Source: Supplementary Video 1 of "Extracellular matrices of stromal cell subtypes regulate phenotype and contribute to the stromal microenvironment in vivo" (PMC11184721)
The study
The authors use two immortalised (hTERT) clonal human bone marrow stromal cell lines, Y201 (stem-cell-like, tri-potent) and Y202 (does not differentiate), and test whether what one line secretes affects the shape and movement of the other.

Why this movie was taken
It is one of two films of Y202 cells in a colony-forming assay, one in medium conditioned by Y201 cells and the other, the control, in medium conditioned by Y202 cells. The file has no descriptive caption; order in the text suggests Y201-conditioned medium, but this is unsure. Single panel, label-free ptychography (quantitative phase imaging, Livecyte), no fluorescent marker; brighter grey means stronger phase signal, and the paper takes the brightest points as cell nuclei. Frames about 23 min apart; the printed clock (h:min:s) runs from 00:00:00 to 95:54:33. Scale bar 500 µm.

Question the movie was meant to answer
How do the shape, movement and spatial arrangement of Y202 cells in a colony behave over four days in this conditioned medium?

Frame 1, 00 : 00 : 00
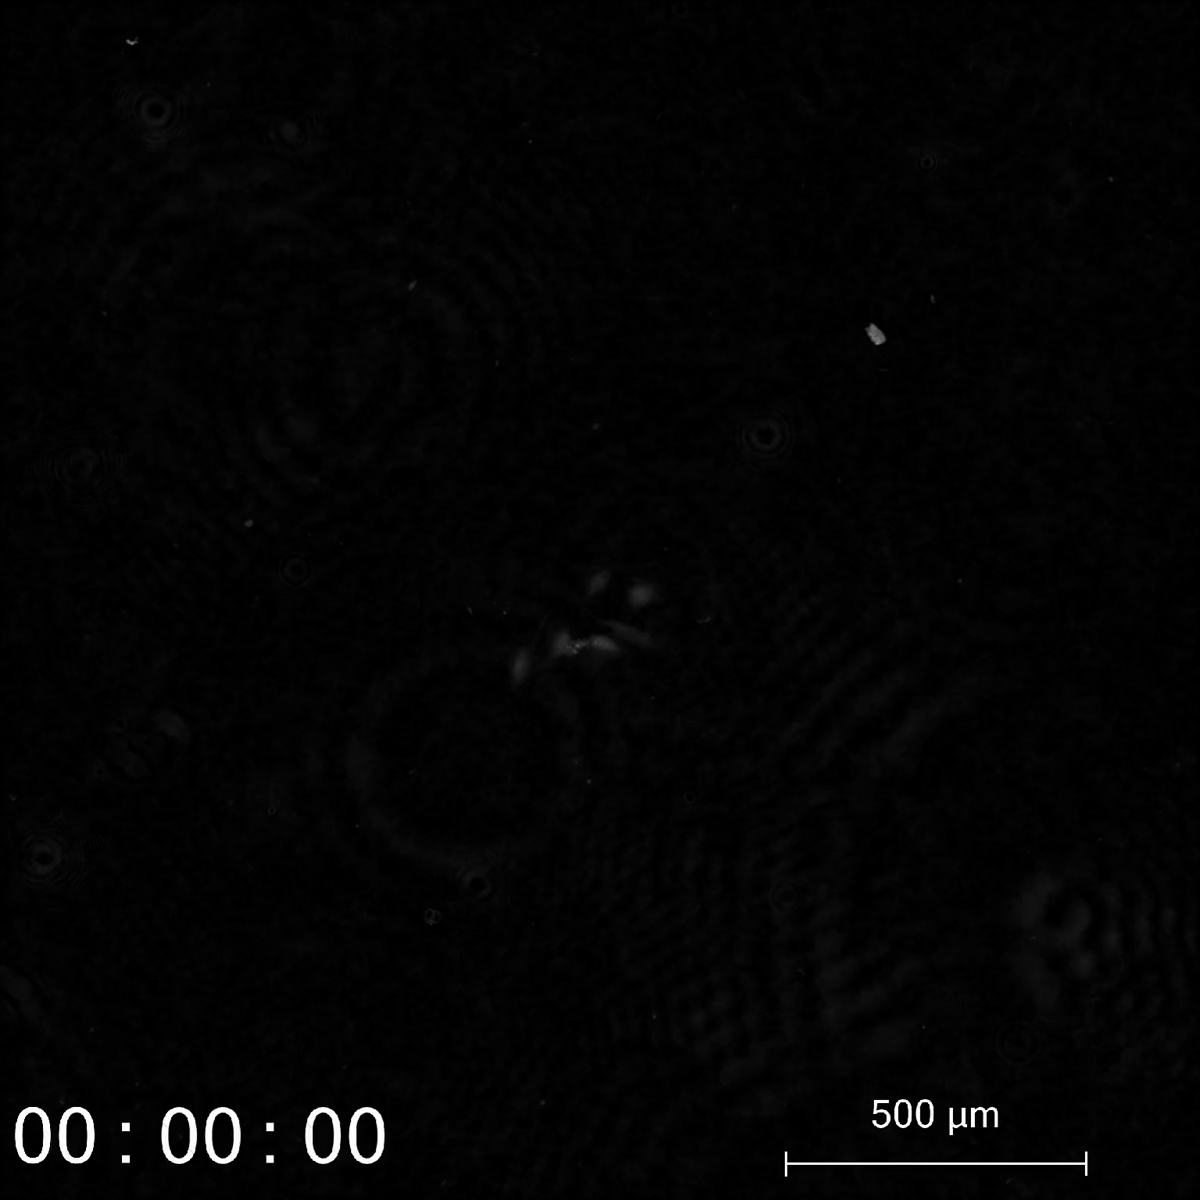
A young colony of human bone marrow stromal cells is starting from a handful of members: about six Y202 cells sit in a loose cluster roughly 250 µm across, surrounded by empty substrate. In a colony-forming assay such a group usually descends from one adherent founder, so these are probably sisters after two or three divisions, although that history is not filmed. The contrast comes from phase delay, which follows local thickness and dry mass. The bright spots are therefore the thick nuclear regions, while thin lamellae and processes may be too faint to see.

The cells are not uniform. Some show short oval bodies, one is a slender spindle, and two lie almost touching with granular material between them, while the others stay separated by gaps. This fits mesenchymal cells, which in general adhere through integrins, crawl by actin-driven protrusion and actomyosin contraction, and make only transient contacts rather than forming an epithelial sheet.

The experiment asks whether factors secreted into the medium, possibly by Y201 cells, change how Y202 cells elongate, migrate and arrange themselves. Secreted matrix proteins are one plausible route. With open space all around, nothing crowds the cells yet, so later spacing or alignment can be compared with this sparse start.

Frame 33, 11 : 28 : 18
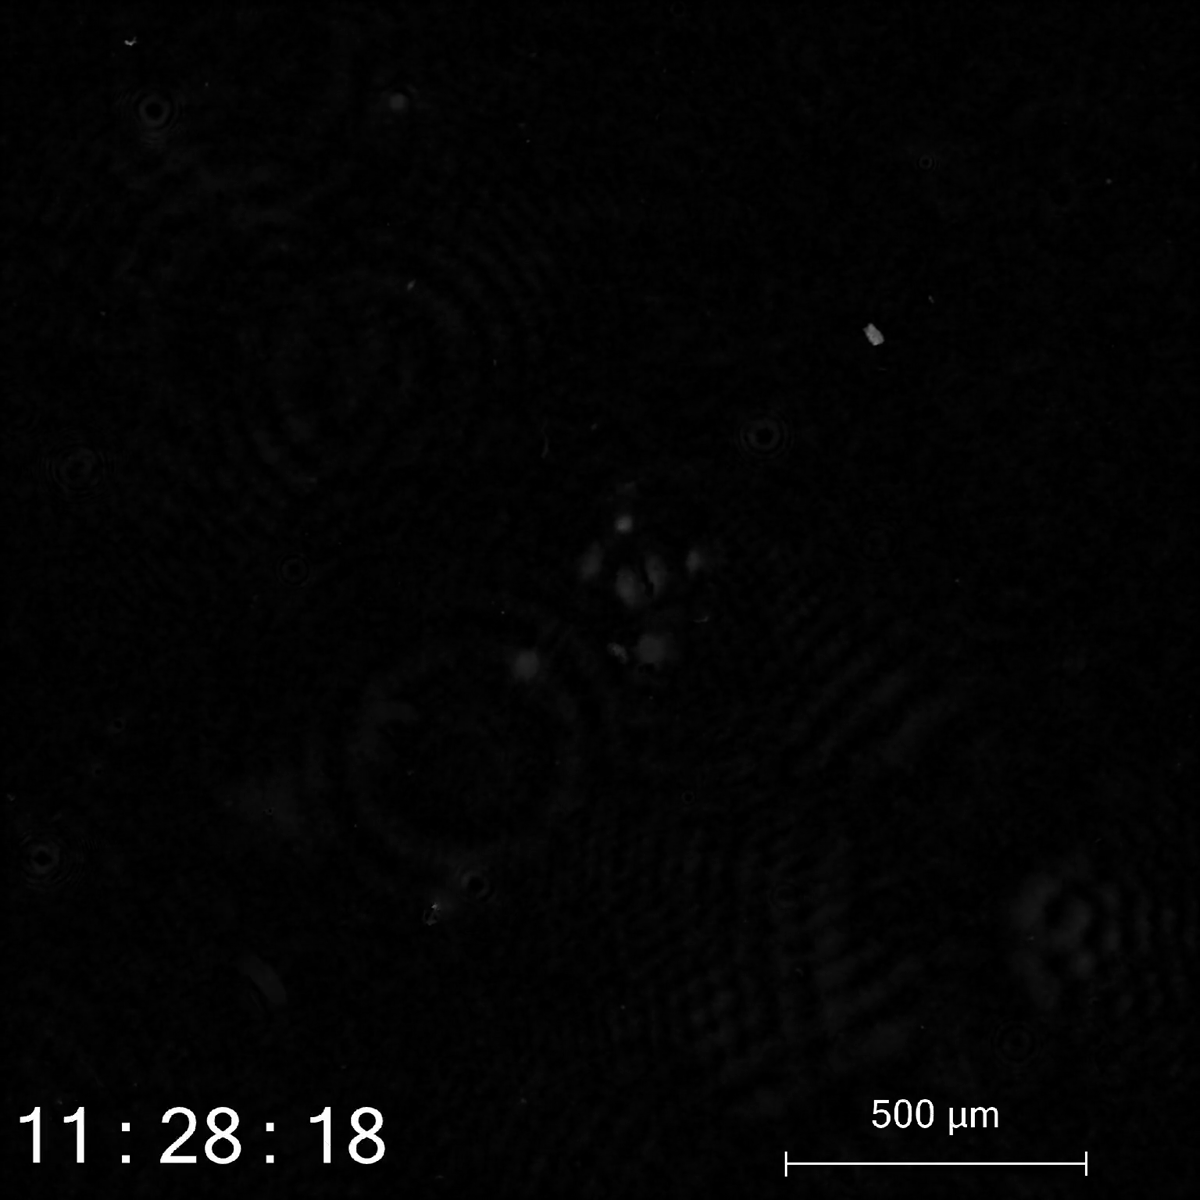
The colony is loosening and has completed one division. At about 6 h 50 min, the cell at the edge farthest from the isolated sister is compact and bright, as expected when a cell retracts and rounds for mitosis. By 7 h 20 min it is a pair lying along its former long axis, so cytokinesis is caught directly and six cells become seven. The daughters crawl about 100 µm apart by 9 h 38 min, each behind a thin fan that is probably a lamellipodium.

The cells also change partners. The row of near-touching cells breaks up within roughly five hours, and by 11 h 28 min most members form an open ring around a close pair, while the isolated sister hardly moves and becomes less elongated. Cells are therefore crawling individually, probably by protrusion and rear detachment, and the cluster stays open. Whether the conditioned medium drives this needs the control.

The granular material is not part of the cell body: the cell carrying it pulls away and leaves it as a free clump by about 9 h 40 min. It is probably debris or shed membrane, and it ends beside a broad neighbour. Faint, fringed bodies outside the colony drift too far between frames to be attached cells.

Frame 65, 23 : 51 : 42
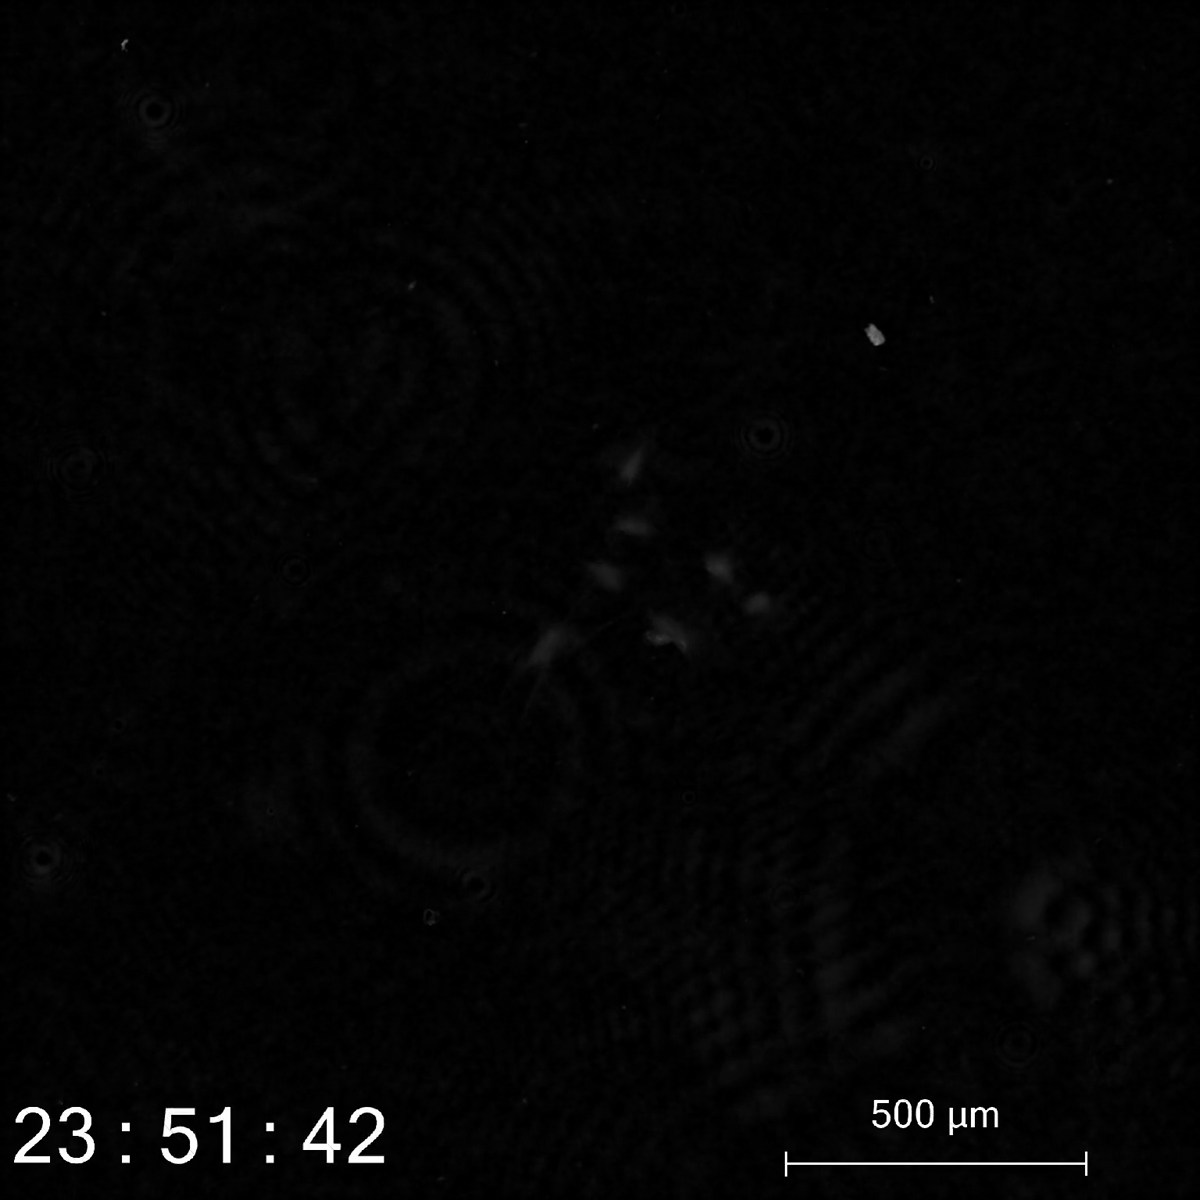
The colony is now spreading by migration rather than proliferation: I count seven cells at both ends of the interval and none visibly rounds up for mitosis, so this is probably growth between divisions. The central pair comes apart within about four hours. One cell moves in behind the outermost cell, which advances roughly 100 µm, and the other shifts to the opposite flank, leaving the middle open. Contact repulsion could produce this, as could random crawling into free space.

The isolated sister stops lagging. From about 12 h it extends a process toward the others, then its body follows by some 50 µm, and by 21 to 24 h it also trails a thin process behind. That fits protrusion, adhesion and slow rear release, and the fine process may touch a neighbour.

The broad cell beside the free granular clump gains contact with it from about 14 h and carries it from then on, and it also gathers a curved filament lying on the substrate. Its change from rounded to pronged is therefore partly collected debris and partly a real change of shape, so tension need not have risen much.

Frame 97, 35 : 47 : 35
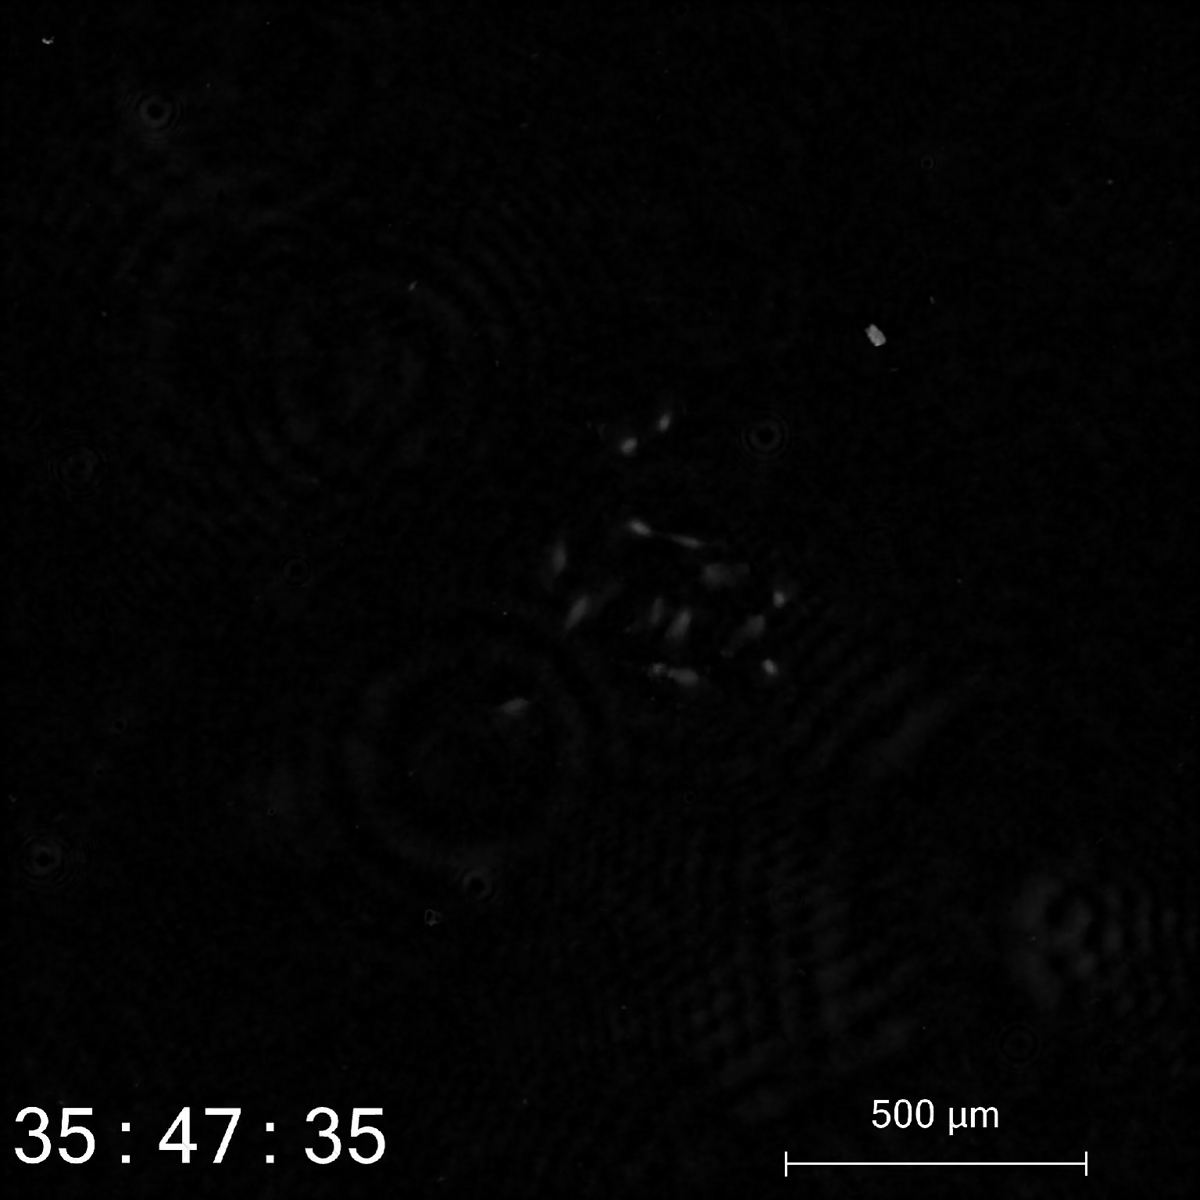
The colony doubles in one burst, from seven cells to fourteen, which supports my reading that the previous interval was growth between divisions. No cell splits before 28 h. The formerly isolated sister is a pair by 29 h 22 min, an inner cell and one on the opposite flank follow by 29 h 50 min, and the other four divide between 32 h and 34 h. All seven therefore split within about four and a half hours. The two daughters of the first division divide 24.8 and 26.6 hours after their birth, so sisters here keep similar cycle lengths.

The former loner and the outermost cell split along their earlier long axis, consistent with adhesion geometry orienting the spindle. The rule is not general: the broad cell carrying the granular clump divides steeply across its length, and only one daughter keeps the clump.

Daughters then crawl apart: the loner's reach about 190 µm, while one new pair still seems joined by a thin strand, perhaps a midbody bridge or trailing process. The colony also lengthens, from about 350 to 530 µm, because one of the loner's daughters and the outermost pair move outward while other small daughters refill the open middle.

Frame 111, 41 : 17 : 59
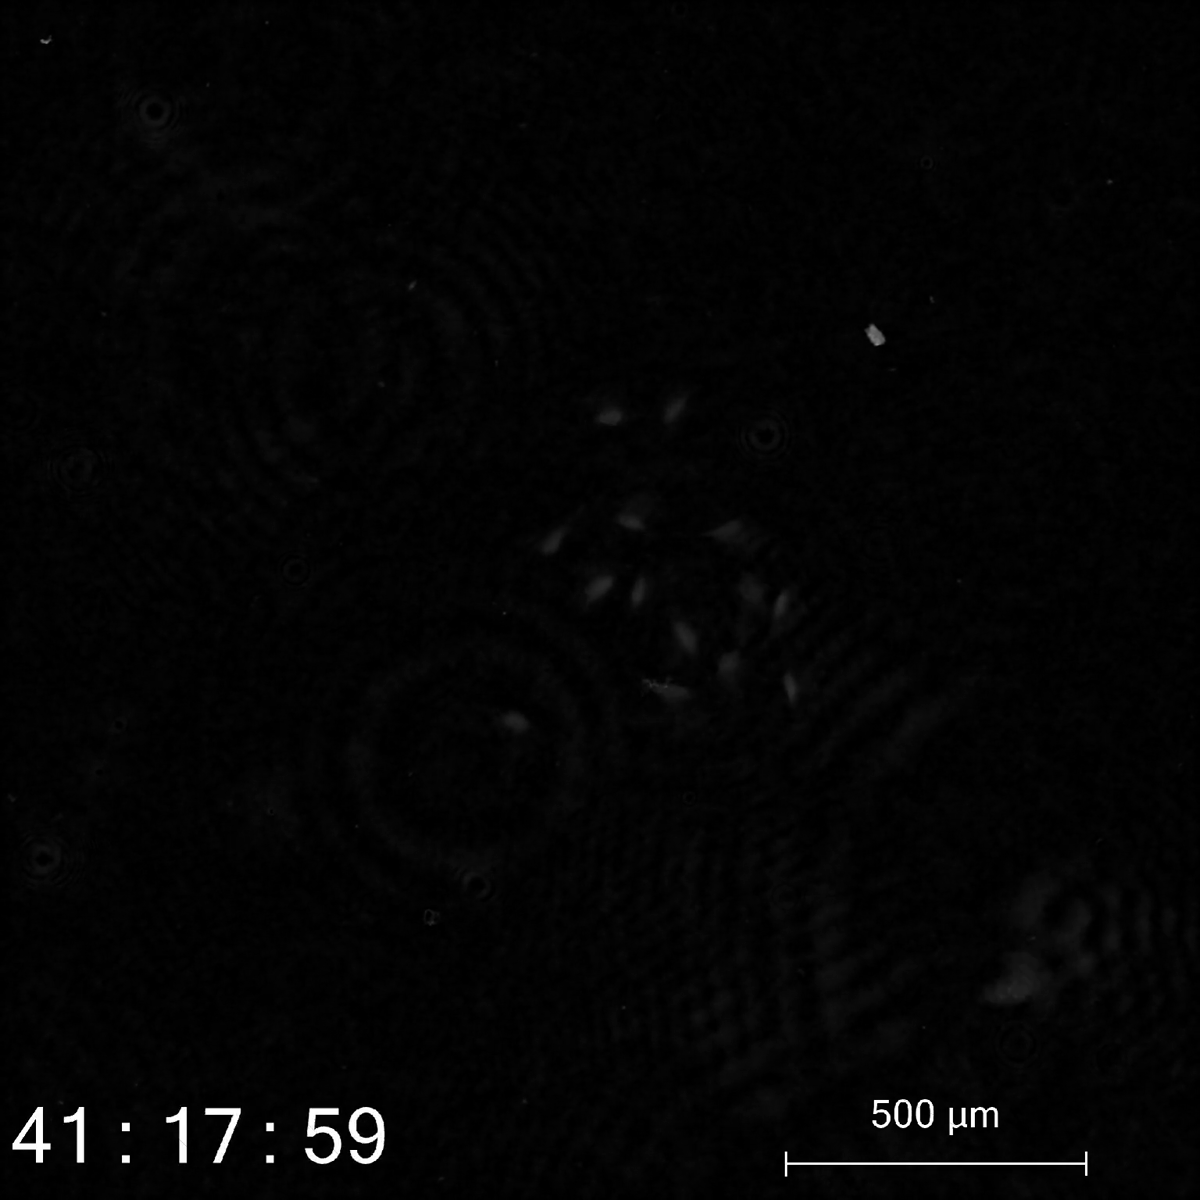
The colony is in a post-division phase in which daughters respread and separate. Fourteen cells are present at both ends of the interval and none visibly rounds for mitosis, as expected if the synchronized burst put most of them in early interphase together. Several compact daughters regain polarity: the two on the flank away from the former loner lengthen into spindles over the first few hours, probably as they rebuild focal adhesions and actin-driven protrusions. Flattening spreads their mass, so their phase signal weakens.

The strand-linked sisters still look joined at 36 h 42 min, with the link stretched, but are apart by 38 h and end about 155 µm from each other. That fits a tether yielding to traction, though midbody bridge and trailing process remain indistinguishable. The outermost sisters move from 70 to about 105 µm apart. Two neighbours near the centre, which come from different mothers, also part, from about 45 to 110 µm, so separation is not confined to sisters.

This opens gaps within a similar overall extent. Contact repulsion or independent crawling could explain it; an effect of the medium cannot be judged without the control.

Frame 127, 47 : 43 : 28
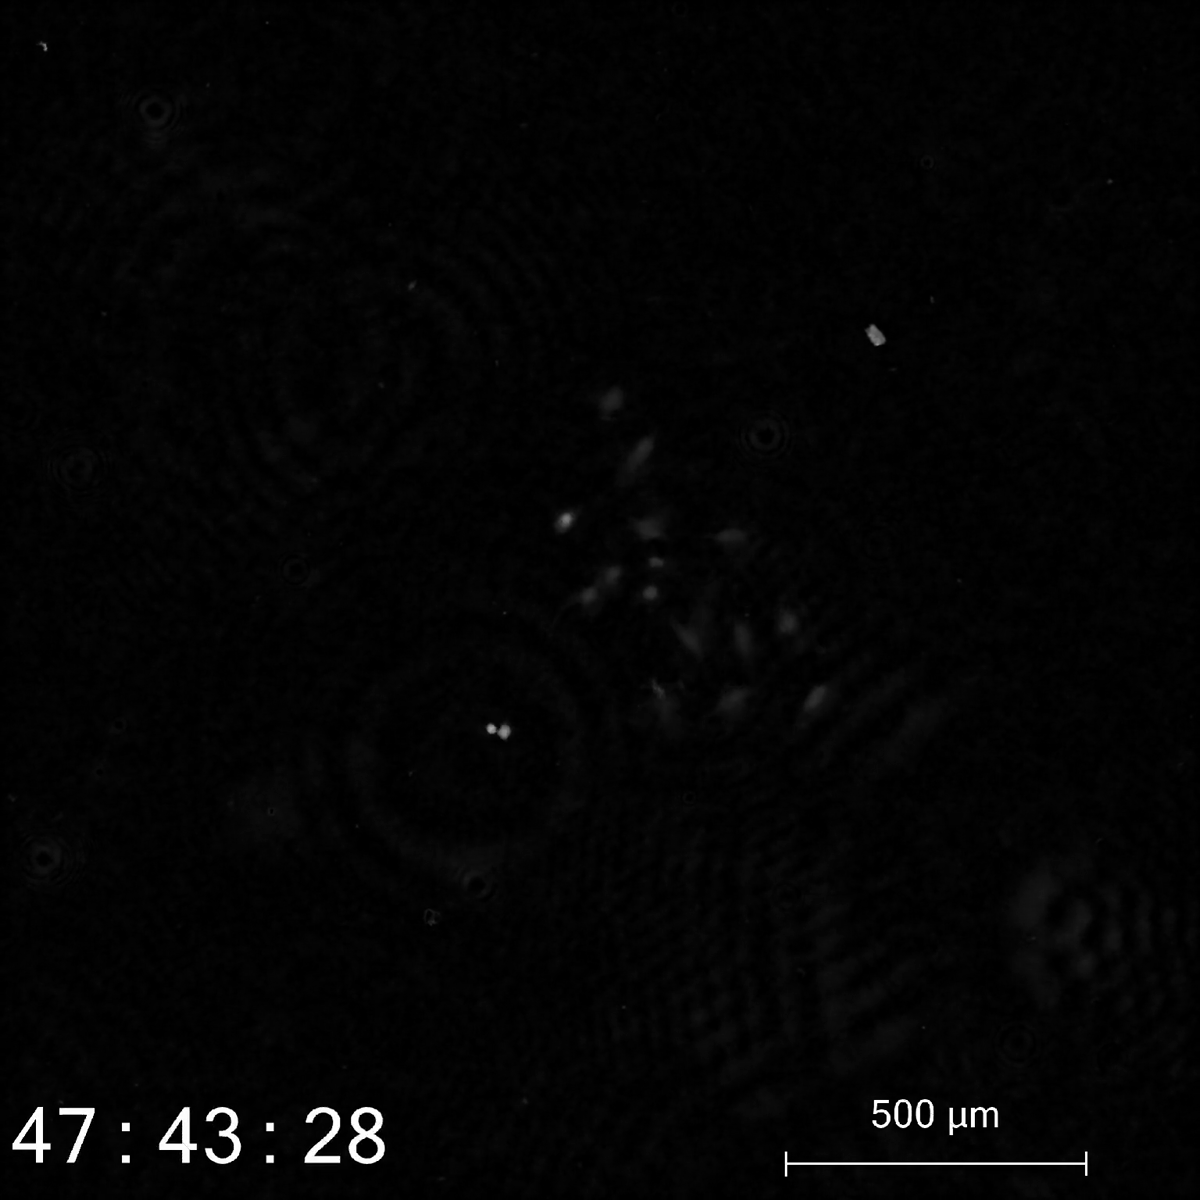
The colony is entering another round of division about 17 to 18 hours after the first splits of the last burst. I count fourteen bodies growing to seventeen. One inner cell brightens by 45 h 26 min while still a spindle, then is a compact pair 55 minutes later; condensed, thickened mitotic cells raise the phase signal. Its neighbour divides by 47 h 15 min, and the solitary cell away from the group forms a tight pair at 47 h 43 min. A cell on the inner pair's flank is bright and compact, probably entering mitosis.

These four cells are the daughters of the two earliest mothers in the burst, the former loner and an inner cell, so birth order and family, rather than position, predict who goes first. Their cycles last only about 17 to 18 hours.

The two inner cells split along their previous long axes, again suggesting that interphase shape guides the spindle, while the solitary cell splits about 40° off its axis. By the end, the two inner sister pairs are each about 50 µm apart and the first has dimmed, so readhesion is quick.

Non-dividing cells keep crawling: one of the outermost pair moves about 100 µm inward, while several on the opposite flank shift outward, keeping the colony open.

